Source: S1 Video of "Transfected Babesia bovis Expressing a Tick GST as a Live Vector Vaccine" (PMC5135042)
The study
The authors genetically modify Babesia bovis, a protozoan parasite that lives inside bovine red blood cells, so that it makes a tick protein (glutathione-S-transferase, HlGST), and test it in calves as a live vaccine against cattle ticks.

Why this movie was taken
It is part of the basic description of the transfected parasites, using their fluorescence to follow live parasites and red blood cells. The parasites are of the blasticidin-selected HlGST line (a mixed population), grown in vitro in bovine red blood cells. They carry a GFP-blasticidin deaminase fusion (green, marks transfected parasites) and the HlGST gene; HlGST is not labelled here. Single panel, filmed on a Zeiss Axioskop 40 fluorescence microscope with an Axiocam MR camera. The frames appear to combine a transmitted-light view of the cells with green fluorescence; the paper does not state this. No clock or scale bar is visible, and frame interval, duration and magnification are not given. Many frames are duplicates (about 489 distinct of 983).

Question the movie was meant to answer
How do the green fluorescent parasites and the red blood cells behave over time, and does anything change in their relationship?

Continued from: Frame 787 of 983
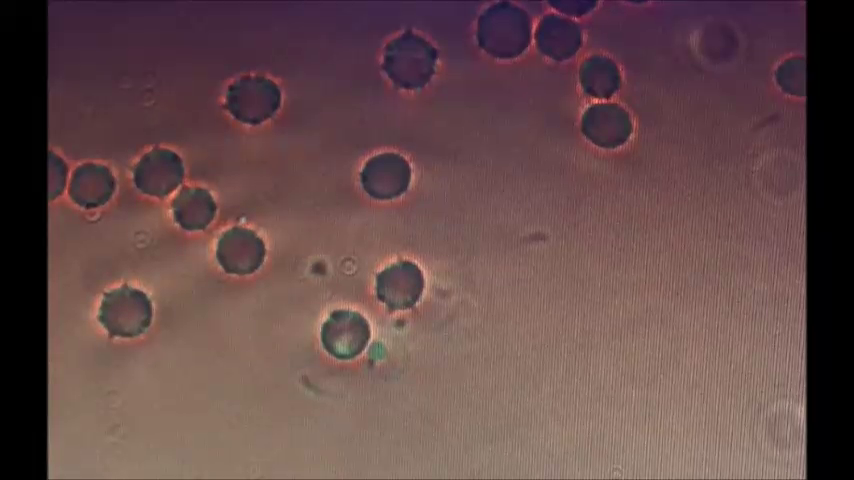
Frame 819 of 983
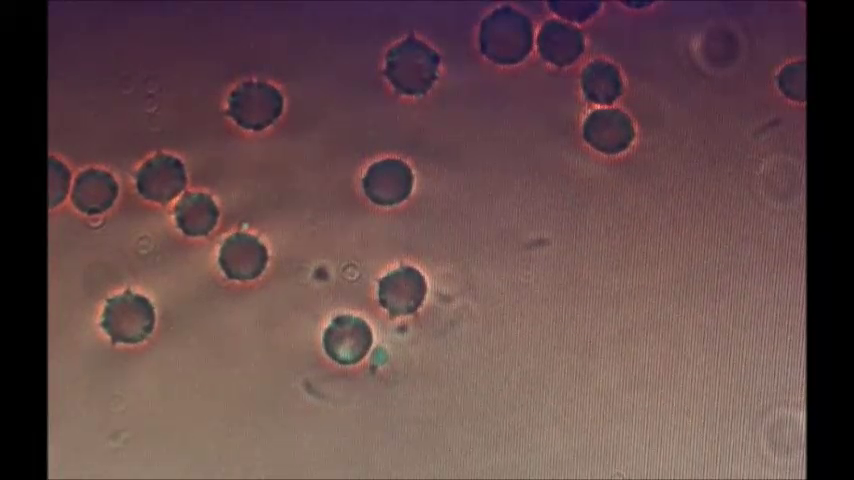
The system did not visibly change. The exposed *Babesia* stays just outside the intact infected red cell as one compact GFP-blasticidin deaminase body, and the enclosed parasite keeps its signal inside a host that still holds its haemoglobin. Neither divides or moves into another cell. The red cells, the exposed parasite and the debris all shift together while their spacing and spicules are preserved, so this is again movement of the preparation or camera.

The speck also stays at the same point on its red cell without entering. It looks more like a small refractile body than a clear GFP-blasticidin deaminase source like the exposed parasite, which makes a transfected merozoite somewhat less likely. Something this small may be too faint to judge, though, and in a mixed population an unlabelled merozoite is possible; attached debris or a membrane fragment fits its long inactivity at least as well.

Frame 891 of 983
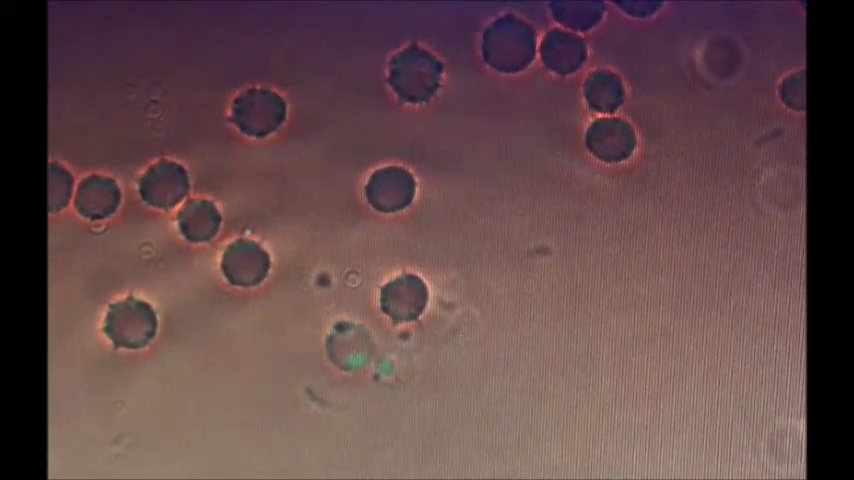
The second infected red cell now lyses too, late in the interval and abruptly, and its contents burst toward the exposed parasite. Its diameter creeps up by about 1% beforehand while uninfected cells do not swell. Then the dark rim fails on the side facing the exposed parasite, a grey lobe or plume appears just outside, and the exposed body jumps away by about a tenth of a host diameter. Haemoglobin is probably escaping under pressure through a local breach. The rest of the cell then pales to a ghost of similar diameter, while other red cells keep their contrast.

The enclosed *Babesia* stays behind. Its GFP-blasticidin deaminase, previously a diffuse glow, resolves into a compact body and shifts about a fifth of a host diameter toward the breach within a few frames. Outflow may have dragged it, and loss of the haemoglobin's lens effect may exaggerate the shift; I see no exit. The spot at the host's edge survives emptying, so it is a distinct body rather than an indentation.

Both visibly infected hosts have now lysed and no neighbour has, which weakens my suggestion that something peculiar to the first host mattered. Slight swelling followed by a burst favours osmotic failure of a fragile infected cell, perhaps helped by light. *B. divergens* hosts instead shrink during egress (PMC6148197), but parasite-driven egress remains possible.

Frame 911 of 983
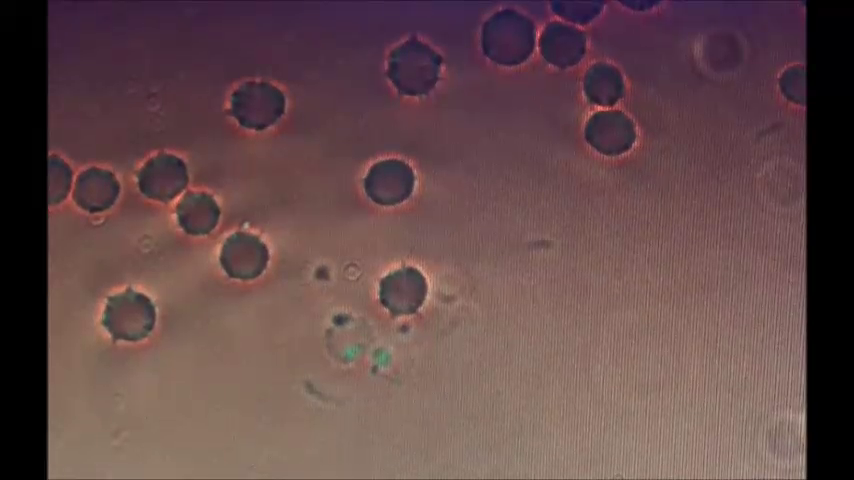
The second host goes on emptying, its pale disc and tint fading steadily to a thin, nearly transparent ring. Residual haemoglobin, perhaps with a little leaked GFP, is probably draining through the breach. The ghost keeps its round outline and diameter, so the membrane skeleton has probably not collapsed or broken into vesicles. The first host faded in the same way and also failed first near the contact, which suggests a similar route, though not what triggered it.

The burst's mechanical effects are now relaxing. The first exposed *Babesia* recoils more than halfway toward where it was before being pushed, so it is probably tethered elastically, perhaps by ghost membrane. The second parasite drifts back from the breach by about a tenth of a host diameter. Each slows as it goes, as recoil would, and neither glides, divides or enters a cell. The second parasite's GFP-blasticidin deaminase looks patchy in some frames, but its total signal does not fall lastingly, so I see no leak from the parasite. The dark edge spot outlasts the haemoglobin, so it is probably attached to the membrane. Other red cells keep their contrast and spicules.

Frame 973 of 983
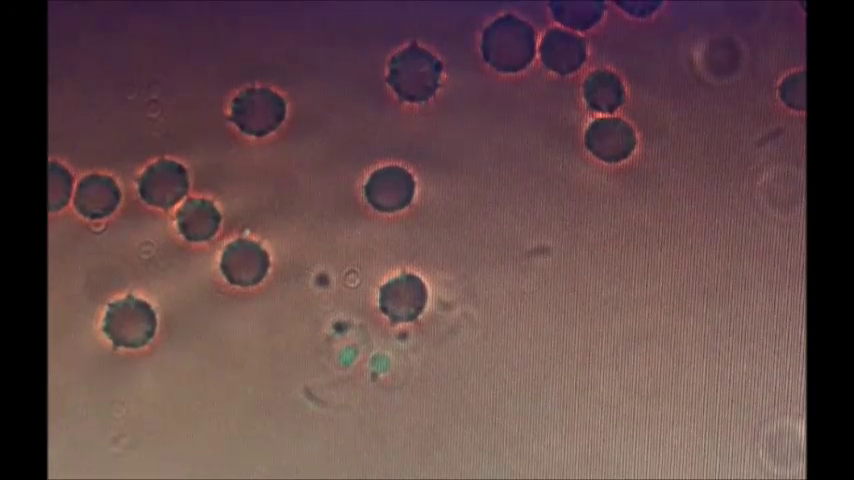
The second host has emptied almost completely, its outline thinning to a bare trace as the last haemoglobin probably drains out, while its *Babesia* stays behind. The parasite's GFP-blasticidin deaminase is a smooth, compact oval, brighter than the first exposed parasite's. It had a similar lead at the start of the movie, so the parasite exposed for longer has lost no extra signal. Both membranes are therefore probably still holding protein in, with bleaching enough to explain the dimming.

This parasite also settles further inward from the ghost's edge, by somewhat less than a tenth of a host diameter, after allowing for the shared drift. The movement slows and continues its retreat from the breach, while the first parasite finishes returning to about its old place. Recoil of tethering membrane explains both better than motility. I still see no pair of separated merozoites, gliding or entry, even with a spiculed red cell close by.

Both visibly infected hosts have thus lysed in turn, leaving their parasites in place, while the surrounding red cells keep their contrast. Infection-linked fragility fits this best, but early egress or light damage cannot be excluded. The distant speck never entered its cell.

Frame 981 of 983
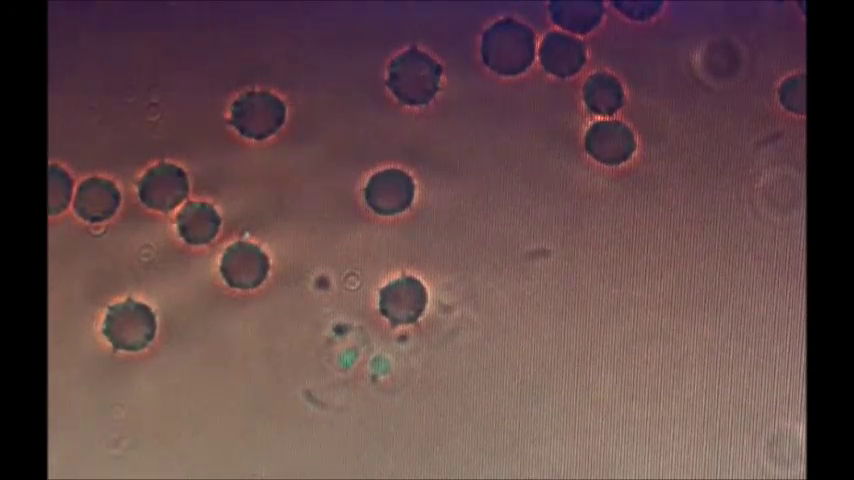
The system did not visibly change in these last frames. Both *Babesia* lie exposed beside the traces of their lysed hosts, each keeping its GFP-blasticidin deaminase in a compact body, and small differences in outline are within the flicker between frames. The second parasite's inward movement has stopped: the two bodies keep their spacing while everything drifts together, as expected once the emptied membrane has relaxed.

Across the movie, the relationship changed through loss of the hosts: each visibly infected red cell abruptly opened near the contact and lost its contents, while its parasite was only shifted locally and stayed with the remains. The GFP dimmed gradually in both parasites, about equally whether enclosed or exposed, which fits bleaching with the protein retained. No division, gliding or entry into another cell was visible, and the other red cells kept their contrast and spicules. Infection-linked fragility, perhaps aggravated by light, remains my best guess, but two lysed cells cannot exclude parasite-driven egress that stalled, nor show whether either parasite is alive.

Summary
Transfected *Babesia bovis* live inside bovine red cells and make GFP-blasticidin deaminase, which marks the parasite bodies; HlGST is not visible. No clock is shown, so times are frame numbers. At frame 1, two touching red cells each hold a fluorescent parasite, and little changes through frame 115. Around frame 151 one host bulges beside the contact, and by frame 161 it has paled to a ghost of similar diameter, probably because haemoglobin escapes through a local breach. It is nearly empty by frame 281. Its parasite stays beside the intact neighbour as a compact body, without gliding, dividing or entering, through frame 819. The second host swells by about 1% or slightly more, then bursts at about frame 877 on the side facing the exposed parasite, pushing that body away by about a tenth of a host diameter. It is almost empty by frame 973, its parasite also left behind, and the displaced first parasite has recoiled to about its old place. GFP dims slowly in both parasites, at similar rates inside and outside a red cell, which fits bleaching. The other red cells keep their contrast and spicules throughout, and the shared drift is movement of the preparation or camera.

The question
The movie answers this partly. The relationship does change: both visibly infected red cells lose their contents one after the other, and each parasite goes from enclosed to exposed. Frames 151 and 161 show the first loss, frames 497 and 787 the long standoff, frames 877 to 891 the second loss, and frame 981 the outcome. The parasites themselves do little that is visible: I saw no division, gliding, transfer or invasion. Their small displacements come with the bursts and relax afterwards. Red cells without a clear signal stay intact. What remains open is the cause of lysis (infection-linked fragility, light damage or stalled egress), whether the parasites are alive, and the real rates, since the frame interval is unknown.

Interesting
1. Only the two visibly infected cells lysed, and each opened first near their shared contact. The second swelled slightly and then burst, as an osmotically strained cell would; *B. divergens* hosts instead shrink during egress (PMC6148197). Infection may make hosts fragile, or contact or an exposed parasite may weaken the membrane. I am moderately confident of the first and not of the second. Test: score swelling and lysis in many infected and uninfected cells, touching or apart, with excitation light on and off, with osmotic protectants and with egress inhibitors.

2. Neither parasite escaped after its host opened. In *B. divergens*, opening the red cell in medium with calcium sets parasites moving, and blocking actin leaves them in a permeabilised host (PMC12872469). These parasites may be immature, damaged or short of a trigger. The first one's push and recoil suggests an elastic tether to host remnants. I am fairly sure of GFP retention and the recoil, unsure of the tether's nature or viability. Test: add a viability dye and a red-cell membrane label, vary calcium, and offer fresh red cells.

3. An unlabelled dark body lies beside each parasite after lysis or at its ghost's edge; one was already visible at its host's edge. These could be denatured haemoglobin, host nuclear remnants, non-fluorescent parasites or debris. I am unsure. Test: DNA and Heinz-body stains, or electron microscopy of the same cells.

